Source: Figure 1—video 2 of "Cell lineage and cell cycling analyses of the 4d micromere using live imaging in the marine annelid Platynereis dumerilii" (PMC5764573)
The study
The authors build a fluorescent live cell cycle reporter for the marine annelid Platynereis dumerilii and use it, with long-term confocal imaging, to follow the lineage and cell cycling of one embryonic cell, the 4d micromere.

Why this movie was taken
It is part of the first test of the reporter. A wild-type embryo was injected at the one-cell stage with mRNAs for HistoneH2A-mCherry (nuclei) and mVenus-Cdt1(aa1-147), a yellow fluorescent protein fused to a truncated Cdt1 carrying a degradation signal. Cdt1-based reporters mark G1 in human and zebrafish cells. Only the mVenus channel is shown here, coloured green; Figure 1—video 1 shows the same recording with both channels. Single panel. Arrowheads label one followed cell, ab, and cells descended from it (a, b and so on). One image every 4 min, starting around 6.5 h after fertilization, for about 2 h; the printed clock appears to be hours:minutes. No scale bar.

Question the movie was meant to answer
Does the mVenus-Cdt1 signal change as embryonic cells go through the cell cycle, when and where in the cell, and how do related cells compare?

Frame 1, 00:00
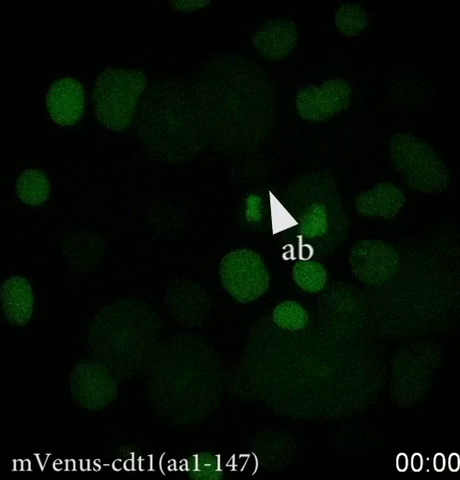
This is a spirally cleaving annelid embryo, about 6.5 h old, whose cells differ in size and no longer divide in unison. All inherited injected mRNA, so the amount of mVenus-Cdt1 in each should depend on continued translation, nuclear import and destruction. Full-length Cdt1 helps license replication origins; in human and zebrafish cells, ubiquitin ligases destroy Cdt1-based reporters as S phase begins, so they accumulate in G1. Early embryonic cycles often have little or no G1, so this recording tests when, and where in the cell, the reporter rises and falls here.

The population is already heterogeneous: many nuclei hold concentrated reporter, others are barely above background, and several large areas carry only faint, diffuse signal, probably cytoplasm. Cell-cycle differences could explain this, but so could uneven mRNA inheritance or focal depth.

Beside the ab arrowhead, two compact, bar- or wedge-shaped bodies sit within weak halos. They look like condensed chromosomes with reporter attached, and the halos suggest that some reporter is free in cytoplasm after nuclear envelope breakdown. They could be separating sister sets or two cells in mitosis; the histone channel would help decide. The arrowhead's tip lies over a nearly dark area, so ab's own phase remains uncertain.

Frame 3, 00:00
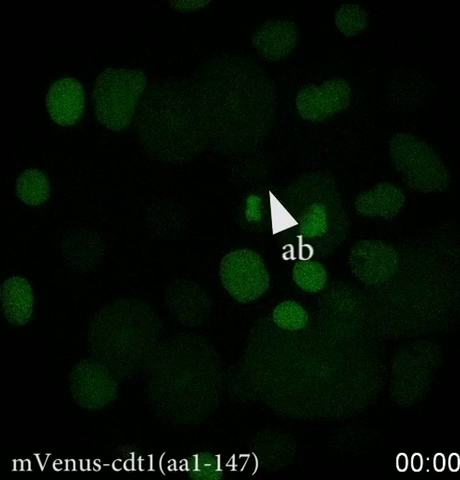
The embryo shows no change because no biological time has passed: the clock still reads 00:00, and every nucleus and both condensed bodies beside ab keep the same shape, place and brightness. This is the same time point held on screen, so the unchanged reporter is not evidence that mVenus-Cdt1 is stable or that any cell has paused in mitosis. The open question about the two bodies therefore stands. If they are sister chromosome sets, each should round up into a nucleus; if they are two separate mitotic cells, each should split in its own right.

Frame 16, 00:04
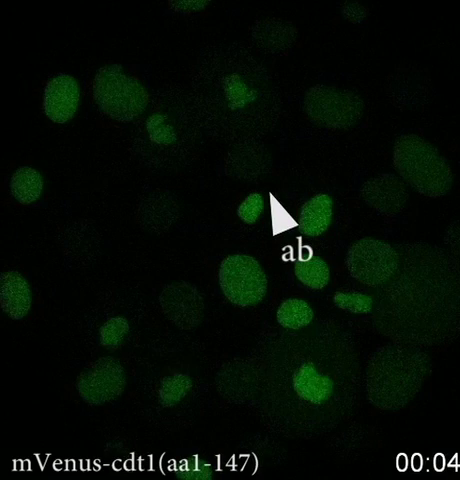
Several cells are leaving mitosis together, and the reporter is moving from their cytoplasm onto chromatin. Areas that held only faint, diffuse mVenus-Cdt1 now contain compact, irregular bright bodies. They appear to form three sister pairs, one very unequal, with a large body and a small bar at opposite ends of the former diffuse area, as expected in spiral cleavage. Such rapid concentration fits chromatin binding as mitotic kinase activity falls, perhaps followed by nuclear import; new translation alone is less likely.

The two bodies beside ab became smooth ovals and lost their halos without splitting, favouring separated sister sets now re-forming nuclei.

Elsewhere, two lobed nuclei became rounder and clearly dimmer. Reporter destruction at S-phase entry soon after division could explain this, although nuclear swelling or a focus shift could contribute. A faint round nucleus is now clearer beyond the arrowhead tip, possibly ab in a low-reporter phase.

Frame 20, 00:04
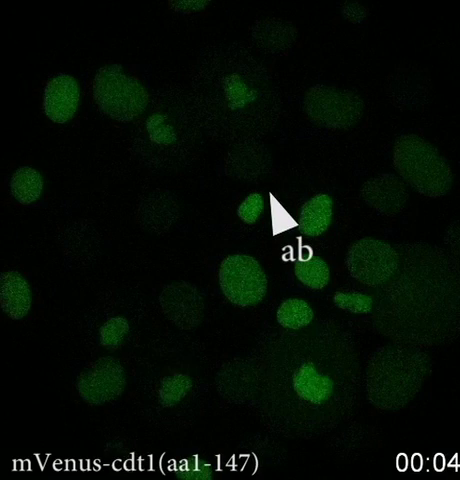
The embryo has not advanced: the clock still reads 00:04, and every nucleus and condensed body keeps its shape and brightness, so this is the same time point held on screen. The unchanged reporter therefore says nothing about how stable mVenus-Cdt1 is.

The still image does suggest an order of mitotic exit. The largest lobed body remains inside a broad, faint halo, as do the irregular bodies on the far side of ab, so some reporter is probably still in their cytoplasm. The smooth ovals beside ab have no visible halo and are probably further along in rebuilding nuclei.

The small bar also borders a second large, faintly labelled area, so it might seem to belong to that cell. The histone channel of the same recording argues against this: the second area holds its own chromosomes, still separating, and they carry no concentrated reporter. The bar, which does carry it, is better read as the small sister of the large lobed body than as a metaphase plate, and it should round into a small nucleus.

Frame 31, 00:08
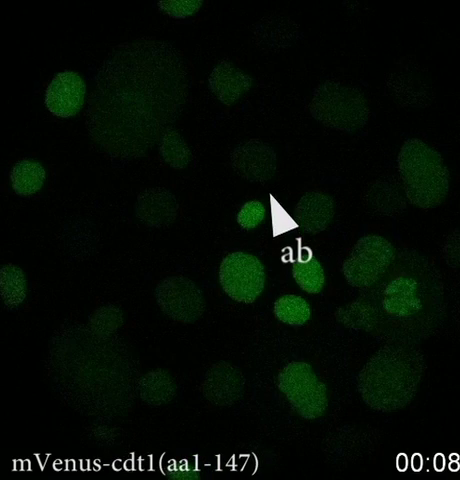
The embryo now shows the reporter's mitotic cycle: release into cytoplasm at entry, return to chromatin at exit, then loss as nuclei re-form. Two large nuclei far from ab have each been replaced by a broad, faint area, fitting nuclear envelope breakdown; here mVenus-Cdt1 fades mainly by dilution, so dimming alone need not mean destruction. No condensed chromosomes stand out within those areas, although the histone channel of the same recording shows them there, so the reporter has left chromatin in early mitosis.

In the other direction, the large diffuse cell near the small bar now has reporter on a lobed chromatin mass. The bar became a rounder body without splitting, as a re-forming nucleus should, and it lost over half of its signal while its large lobed sister lost about a third. Here the small daughter fades first.

Several nuclei that recently left mitosis are smoother and dimmer without a cytoplasmic halo, consistent with destruction at early S phase. One oval flanking ab faded sharply while the other stayed bright; if they are sisters, they differ in timing, and in this pair the smaller one keeps its signal. Swelling or focus could contribute.

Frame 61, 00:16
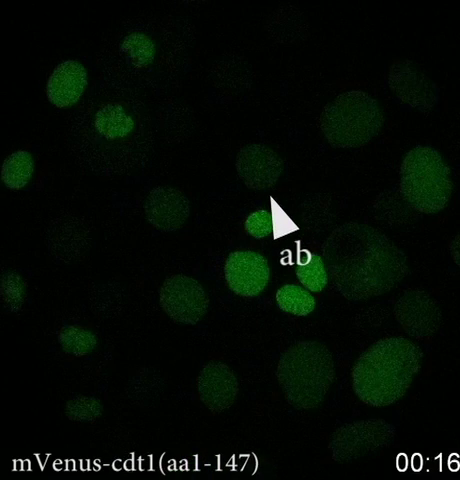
Two large cells finish mitosis, and their reporter returns to chromatin in both daughters. Each broad, diffuse area became a paired area by 00:12, fitting cytokinesis, then resolved by 00:16 into two compact bodies, with faint cytoplasmic signal still visible around the upper pair. Intact nucleus to reporter-bearing daughters thus took at most about 12 min, consistent with capture of existing protein rather than mainly new synthesis.

A cell near ab does the reverse: its nucleus is replaced by diffuse signal, probably at envelope breakdown. The dark round zone inside may be a spindle pole or another excluded structure.

The lobed mass that had just left mitosis rounded and faded, while the faded oval flanking ab nearly vanished; the other stayed bright, so their difference persists. Meanwhile several intact nuclei, including a large one far from ab and the faint candidate for ab, brightened without dividing. Reporter therefore probably rebuilds later in interphase, perhaps late S or G2, so high signal need not mean G1; focus shifts may contribute.

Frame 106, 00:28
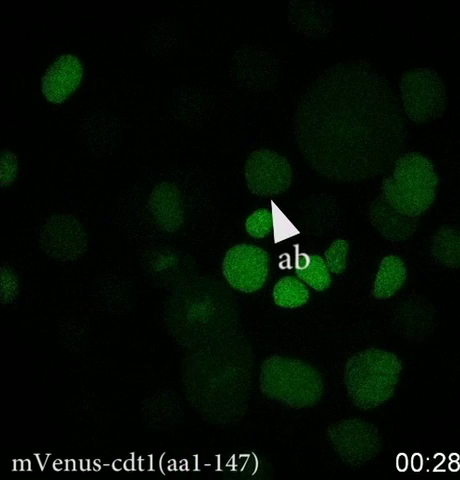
The division beside ab shows that reporter returns to chromatin in both daughters within about 8 minutes of being seen dispersed. Its diffuse signal resolves by 00:24 into a small irregular body and a larger one in a faint halo; by 00:28 both are smoother and the halo is gone. The daughters look unequal, as expected in spiral cleavage.

The pairs that left mitosis by 00:16 do the opposite: their nuclei round up and dim by 00:20, then nearly vanish by 00:28. Loss after import fits destruction at S-phase entry, implying little or no G1 in these cells, although swelling or focus could contribute.

A large nucleus beyond ab that had been visible through interphase gives way to a broad diffuse area by 00:24, supporting reporter rebuilding before mitosis. Another cell dispersed its reporter by 00:20 and now probably has it on two chromatin masses, while its neighbour is just entering mitosis.

The bright small nuclei beside ab retain their reporter, perhaps reflecting a longer pre-S phase. The probable ab nucleus keeps brightening without dividing.

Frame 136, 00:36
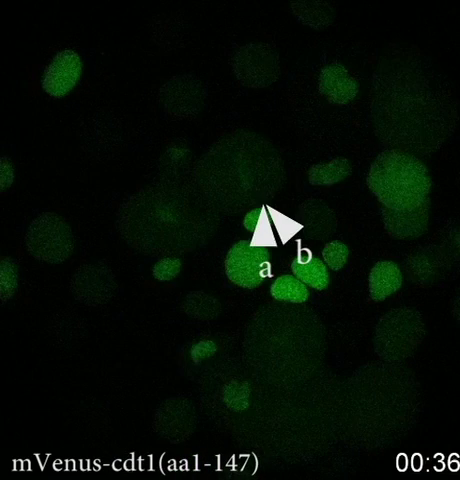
Cell ab enters mitosis, confirming that the round nucleus beyond the arrowhead tip was ab's. It is intact at 00:32, but by 00:36 its reporter is spread through the cell, with a faint central streak where the histone channel of the same recording shows the metaphase plate. Having brightened through interphase, about sixfold since 00:00, it links high reporter with late interphase too, not G1 alone. The labels now name daughters a and b, though two nuclei are not yet distinct.

Many neighbours follow within minutes. Several large nuclei disperse their reporter by 00:32, while the large cell already in mitosis at 00:28 only begins to gather it on two chromatin masses by 00:32, each still in a cytoplasmic haze, and clears the haze by 00:36.

In a probable unequal sister pair to one side of ab, the larger nucleus fades by 00:36 while the smaller stays bright, suggesting later destruction, perhaps a longer G1. The small nuclei beside ab also persist. Some nuclei that had nearly vanished by 00:28 are becoming visible again, consistent with renewed accumulation after S phase, though focus could contribute.

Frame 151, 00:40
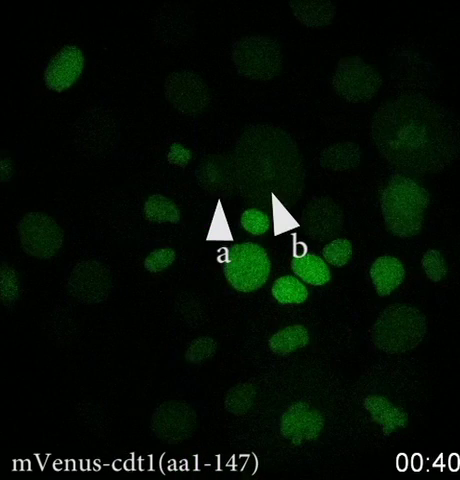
Cell ab is dividing unequally. Its diffuse area is now a smaller lobe, labelled a, joined to a larger one, labelled b, as expected in spiral cleavage. Most reporter is still cytoplasmic in both, with a faint concentration in each lobe, probably the start of return to chromatin (the histone channel could confirm this).

Other cells are further along. Beside a, the neighbouring cell that was diffuse at 00:36 has cleared, leaving a compact body that may be sister to the small lobed one nearby. On the far side of the persistent bright nuclei, broad diffuse areas have resolved into a smooth oval and two large lobed masses. The lobes probably reflect chromosome groups enclosed separately before their nuclei fuse. Recapture within about 4 minutes favours redistribution of existing protein over new synthesis.

Earlier-dividing lobed nuclei have rounded, swollen and dimmed, consistent with dilution plus S-phase destruction. The bright small nuclei remain bright and undivided.

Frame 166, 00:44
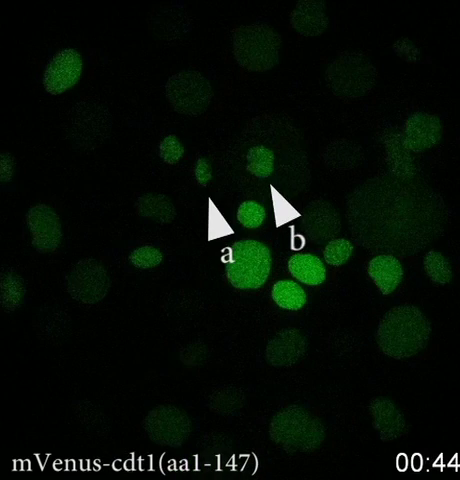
Cell ab's daughters have recaptured the reporter: a now holds it in a small, narrow body and b in a larger, notched one. This confirms the unequal division and supports the faint concentrations at 00:40 as the start of return to chromatin. Only b keeps a faint cytoplasmic halo, so its recapture is probably less complete. From intact ab nucleus to reporter-bearing daughters took at most 12 minutes, as in the earlier large cells.

The large, bright nucleus on b's side of the embryo gives way to a broad, faint area, again placing high reporter just before mitosis. The adjacent diffuse cell now has a compact chromatin body, and a smaller, fainter body further from b is probably its sister. The dim elongated mass touching the compact body carries almost no histone label in the same recording, so it is unlikely to be chromatin from this division.

Elsewhere, the two large lobed masses become rounder and dimmer, while a nucleus near a and another beyond the persistent bright group also fade, consistent with loss at S-phase entry. The bright group's signal is still rising, which argues against general bleaching.

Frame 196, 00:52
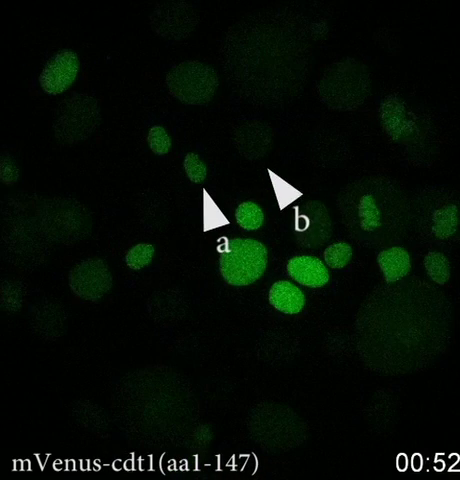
Cell ab's daughters now diverge: b loses nearly all its reporter within 8 minutes, while a keeps it. The nucleus of b swells as it dims by 00:48 and is a barely visible disc by 00:52, whereas a only smooths into a larger oval. The profile of b's nucleus grows about 1.7-fold while its signal falls about sevenfold above background, so swelling alone cannot account for the loss; destruction as b enters S phase probably does. The smaller daughter probably enters S phase later, perhaps after a longer G1. Because they share a mother, different mRNA inheritance alone is an unlikely cause.

The large cell that was diffuse at 00:44 elongates by 00:48, then by 00:52 holds two separated chromatin bodies, each within a faint cytoplasmic halo: recapture after chromosome segregation. Beside it, another large nucleus disperses its reporter only after 00:48, as do large nuclei at opposite ends of the field, so mitoses remain staggered.

The dim mass without histone label persists and shifts beside the neighbouring nucleus, which has rounded and faded as other large daughters do.

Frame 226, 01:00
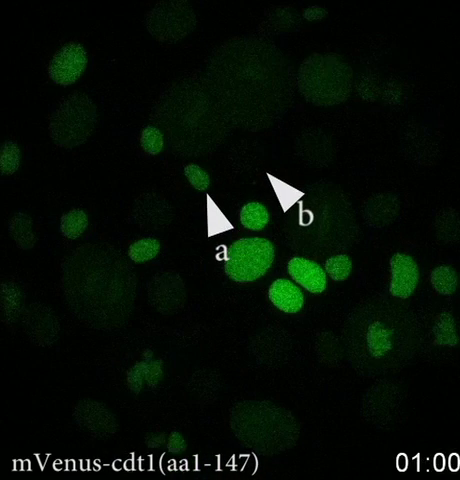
Cell b has now lost essentially all detectable reporter, while its smaller sister a keeps it in a compact oval, so the difference between them persists more than 12 minutes after division. The small daughter is probably still before S phase.

Both daughters of the large cell that held two chromatin bodies at 00:52 behave like b: by 00:56 they smooth and dim, and by 01:00 they are faint discs. The next large cell elongates at 00:56, then recaptures reporter on two irregular chromatin masses by 01:00. At the opposite edge, a diffuse cell resolves by 00:56 into two small bodies, probably sisters; one then fades while the other stays bright, though focus could contribute.

The nucleus beside b was already dim, yet it disperses its reporter by 00:56 and now shows a faint central streak, perhaps spindle or chromatin. Mitotic entry therefore does not require high reporter, which qualifies my earlier link. Two other large nuclei also break down, while another, still intact, brightens.

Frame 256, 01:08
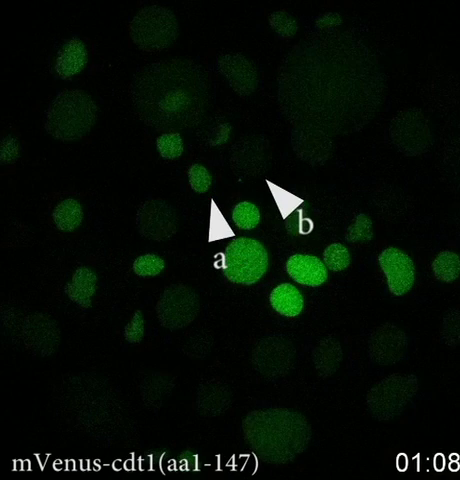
Cell b's nucleus is faintly visible again by 01:08 without dividing, suggesting that it is rebuilding reporter after its low phase, while a still has not lost its own. Several other dim interphase nuclei brighten too, consistent with renewed accumulation once S-phase destruction ends, though focus could contribute.

The large intact nucleus that was brightening at 01:00 persists to 01:04, then gives way to a broad diffuse area, fitting envelope breakdown after reporter build-up. Beside it, the two adjoining diffuse areas recapture reporter about 4 minutes apart, so they are probably separate mitotic cells. The earlier one's chromatin is already a smooth, dim oval. The later one holds a larger body in a halo and a small body nearby, probably unequal sisters.

Another large cell, on a's side of the embryo, likewise resolves into a larger mass and a narrow one. The two irregular masses seen at 01:00 swell and fade to faint discs within 8 minutes, again leaving little time for G1.

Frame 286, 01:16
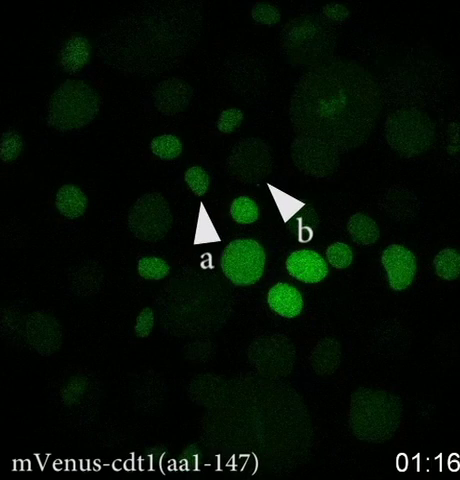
The difference between a and b now repeats in two other probable unequal sister pairs: the larger nucleus loses its reporter while the smaller keeps it. Beyond a, the larger mass gathers its halo's reporter by 01:12, then fades to a faint disc by 01:16, while its small partner rounds into a still-bright oval. In the pair on a's side, the larger nucleus nearly vanishes and the narrow one persists. With a still bright and b slowly brightening, this probably reflects later S-phase entry by small daughters, though they might instead degrade the reporter less efficiently.

Three large nuclei, all intact at 01:12, give way to broad diffuse areas by 01:16, fitting envelope breakdown; the one between a's side and the bright group had just brightened.

The large cell dispersed at 01:08 stays diffuse at 01:12. By 01:16 two haloed areas hold irregular chromatin masses, probably its daughters recapturing reporter.

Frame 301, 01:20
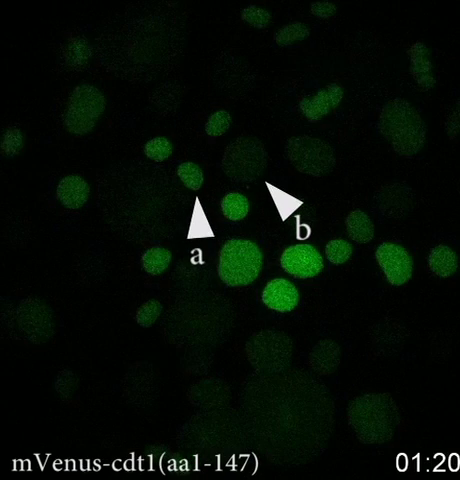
Large cells finish mitosis on b's side of the embryo. The reporter spread through their cytoplasm at 01:16 has gathered onto chromatin by 01:20: the bigger halo has cleared around a compact lobed mass, and the smaller around a smooth oval. The histone channel of the same recording shows both arising from one separating chromosome set, so they are unequal sisters. A second lobed body further out, similar in shape, comes from a different mitotic cell.

Left of a, a large, only moderately labelled nucleus gives way to a broad diffuse area, probably at envelope breakdown, again showing that mitotic entry does not require high reporter. The large diffuse cell near the bright group remains in mitosis, while the one furthest from a now looks like two adjoining areas, perhaps early cytokinesis.

The larger daughter beyond a fades further, consistent with continued S-phase destruction. Cell a stays bright and b dim, about 36 minutes after their nuclei reappeared.

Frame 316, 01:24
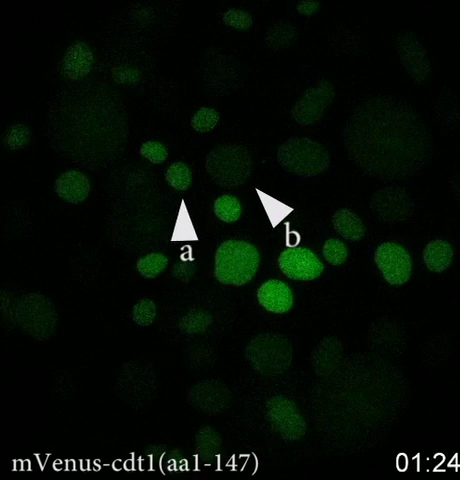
Several large cells are again crossing mitosis in opposite directions. Three large nuclei, one on a's side, one on b's side and one beyond the bright group, have given way to broad diffuse areas, fitting nuclear envelope breakdown. The cells ahead of them recapture reporter on chromatin: the diffuse cell near the bright group now has a compact body and a fainter, smaller one nearer a, probably unequal sisters. The two adjoining areas furthest from a have resolved into a large lobed mass and a smaller body, supporting cytokinesis there.

On b's side, the large lobed daughter and its small oval sister each lose more than half of their signal within 4 minutes, so this unequal pair, unlike a and b, fades together. The unrelated lobed body further out dims as well, while smaller nuclei nearby keep their signal.

Left of a, the diffuse cell may be forming a small lobe, perhaps the start of unequal cytokinesis. Cell b continues its slow recovery; a retains clear reporter, and its slight dimming matches that of the persistently bright nuclei, so it does not suggest destruction.

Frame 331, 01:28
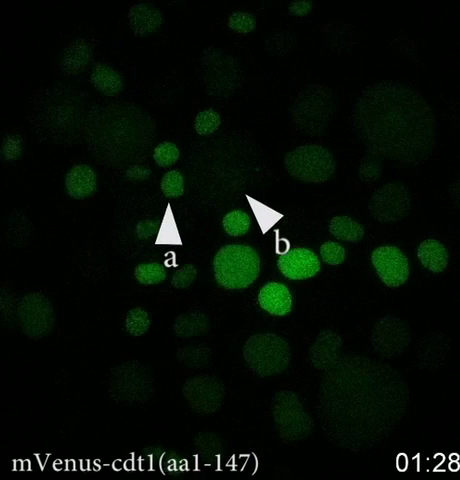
Cell b enters mitosis while its sister a stays in interphase, so their difference now extends to division timing. By 01:28 b's weakly labelled nucleus has given way to a very faint, broad haze between a and the arrowhead tip, fitting nuclear envelope breakdown with dilution. A focus shift is less likely, because neighbouring nuclei remain clear. Recapture to re-entry took about 44 minutes in b. Cell a still has a compact, bright nucleus, in keeping with a longer cycle and probably a longer pre-S phase.

The mitotic cell left of a has cleared, leaving a small body on either side of its former area, probably daughters recapturing reporter. The large diffuse cell beyond a now forms two adjoining areas, suggesting cytokinesis, while the one on b's side has a small lobe, probably an unequal division. The diffuse cell beyond the bright group remains in mitosis.

On b's side, the lobed daughter and its small oval sister fade further together, as expected for S-phase destruction with similar timing in both. Small size alone therefore does not guarantee later loss.

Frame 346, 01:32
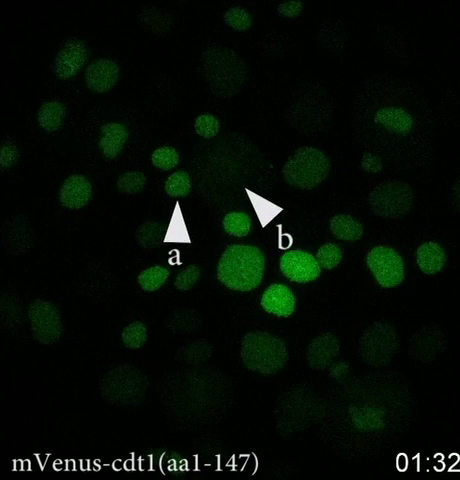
Three large cells finish mitosis together, and mVenus-Cdt1 returns to chromatin in their probable daughters within 4 minutes. Beyond a, the two adjoining diffuse areas each now hold a compact body, one notched, and their haze has almost cleared, supporting cytokinesis there. On b's side, the large cell holds an oval mass in a very faint halo, with a small body where its lobe was, which supports unequal division. Beyond the bright group, the other diffuse cell likewise has an irregular mass in a halo and a small body at its edge, probably its smaller sister.

Behind them, one moderately labelled nucleus near that cell gives way to broad haze, fitting nuclear envelope breakdown. The faint broad body beside it is different: it is the lobed daughter that left mitosis at 01:24, whose nucleus has swollen and dimmed, as expected for loss at S-phase entry. Cell b remains in mitosis, its faint haze now a rounder area without visible chromatin, while a keeps its compact, labelled nucleus.

Of the probable daughters left of a, one swells while the one below it dims, as expected near S-phase entry, though focus could contribute.

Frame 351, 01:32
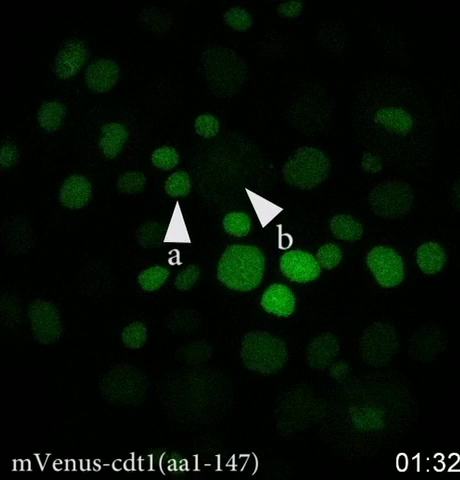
The embryo has not advanced: the clock still reads 01:32, and every nucleus and dispersed cell keeps its shape and brightness, so this is the same time point held on screen. The unchanged haze around b is therefore not evidence of a mitotic delay, nor does a's steady signal show that its reporter is stable.

The still image does limit one earlier idea. Reporter level does not simply follow nuclear size: the large nucleus in the bright group is strongly labelled, while a small nucleus near a is dim. The large one has been bright and undivided since the first frame, so it has probably never entered S-phase destruction here; the small one, newly out of mitosis, may have begun it, though focus or uneven mRNA inheritance could contribute. Small daughters keeping their signal longer is thus best judged between sisters of known age, as with a and b.

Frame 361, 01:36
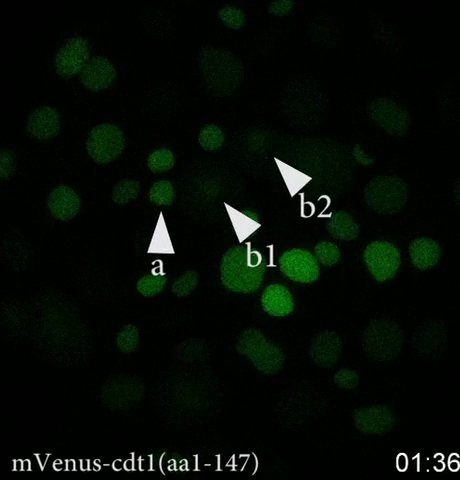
Cell b has divided into b1 and b2 while its sister a remains in interphase, so their cycles now differ by at least one division. The haze around b at 01:32 has become two adjoining faint areas, each with a slight central concentration that is probably reporter starting to return to chromatin. Because b entered mitosis with little reporter, its daughters begin dim, and low signal in them does not yet show S-phase destruction.

Beside b2, a large intact nucleus has given way to a broad diffuse area, as has one far out on a's side, fitting nuclear envelope breakdown.

In the large cell on b's side, the halo has cleared and the main nucleus has swollen and dimmed; its probable small sister keeps a compact body. Beyond the bright group, the irregular mass has likewise lost its halo and become a smooth oval, and its small partner has rounded and brightened. This supports both pairs as unequal sisters. Beyond a, the notched body has also rounded and enlarged, consistent with nuclear re-formation.

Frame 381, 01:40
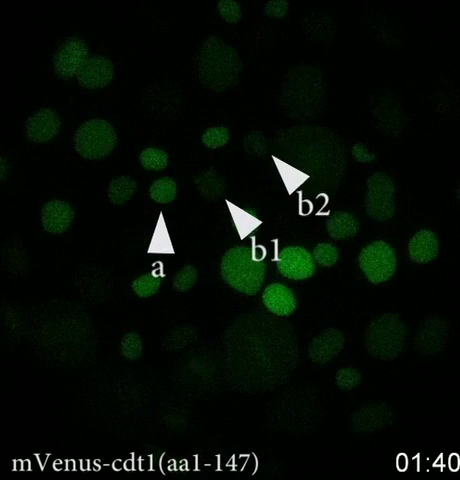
Cell b's daughters have recaptured their reporter: the haze has cleared and b1 and b2 each hold a small, faint body, b1's still irregular and b2's rounder. This confirms the central concentrations at 01:36 as early return to chromatin. Both start dim, as expected from b's low level before mitosis, while a remains labelled and undivided.

Two unequal sister pairs now repeat the a/b difference. On b's side and beyond the bright group, the larger nucleus loses about half of its signal within 4 minutes while its small partner stays labelled, fitting earlier S-phase entry in the larger daughter. Not every large daughter follows: the rounded, formerly notched nucleus beyond a keeps its reporter and has swollen further, so it is probably still before S phase 8 minutes after recapture.

The elongated, pinched nucleus below the bright group gives way to a broad diffuse area with a faint central streak, fitting envelope breakdown, while the cell that broke down nearby at 01:32 now shows two faint bodies, probably its daughters. On b's side, a round nucleus has just become similarly elongated and waisted, perhaps deformed by separating centrosomes before mitosis. The large cell beside b2 remains in mitosis.

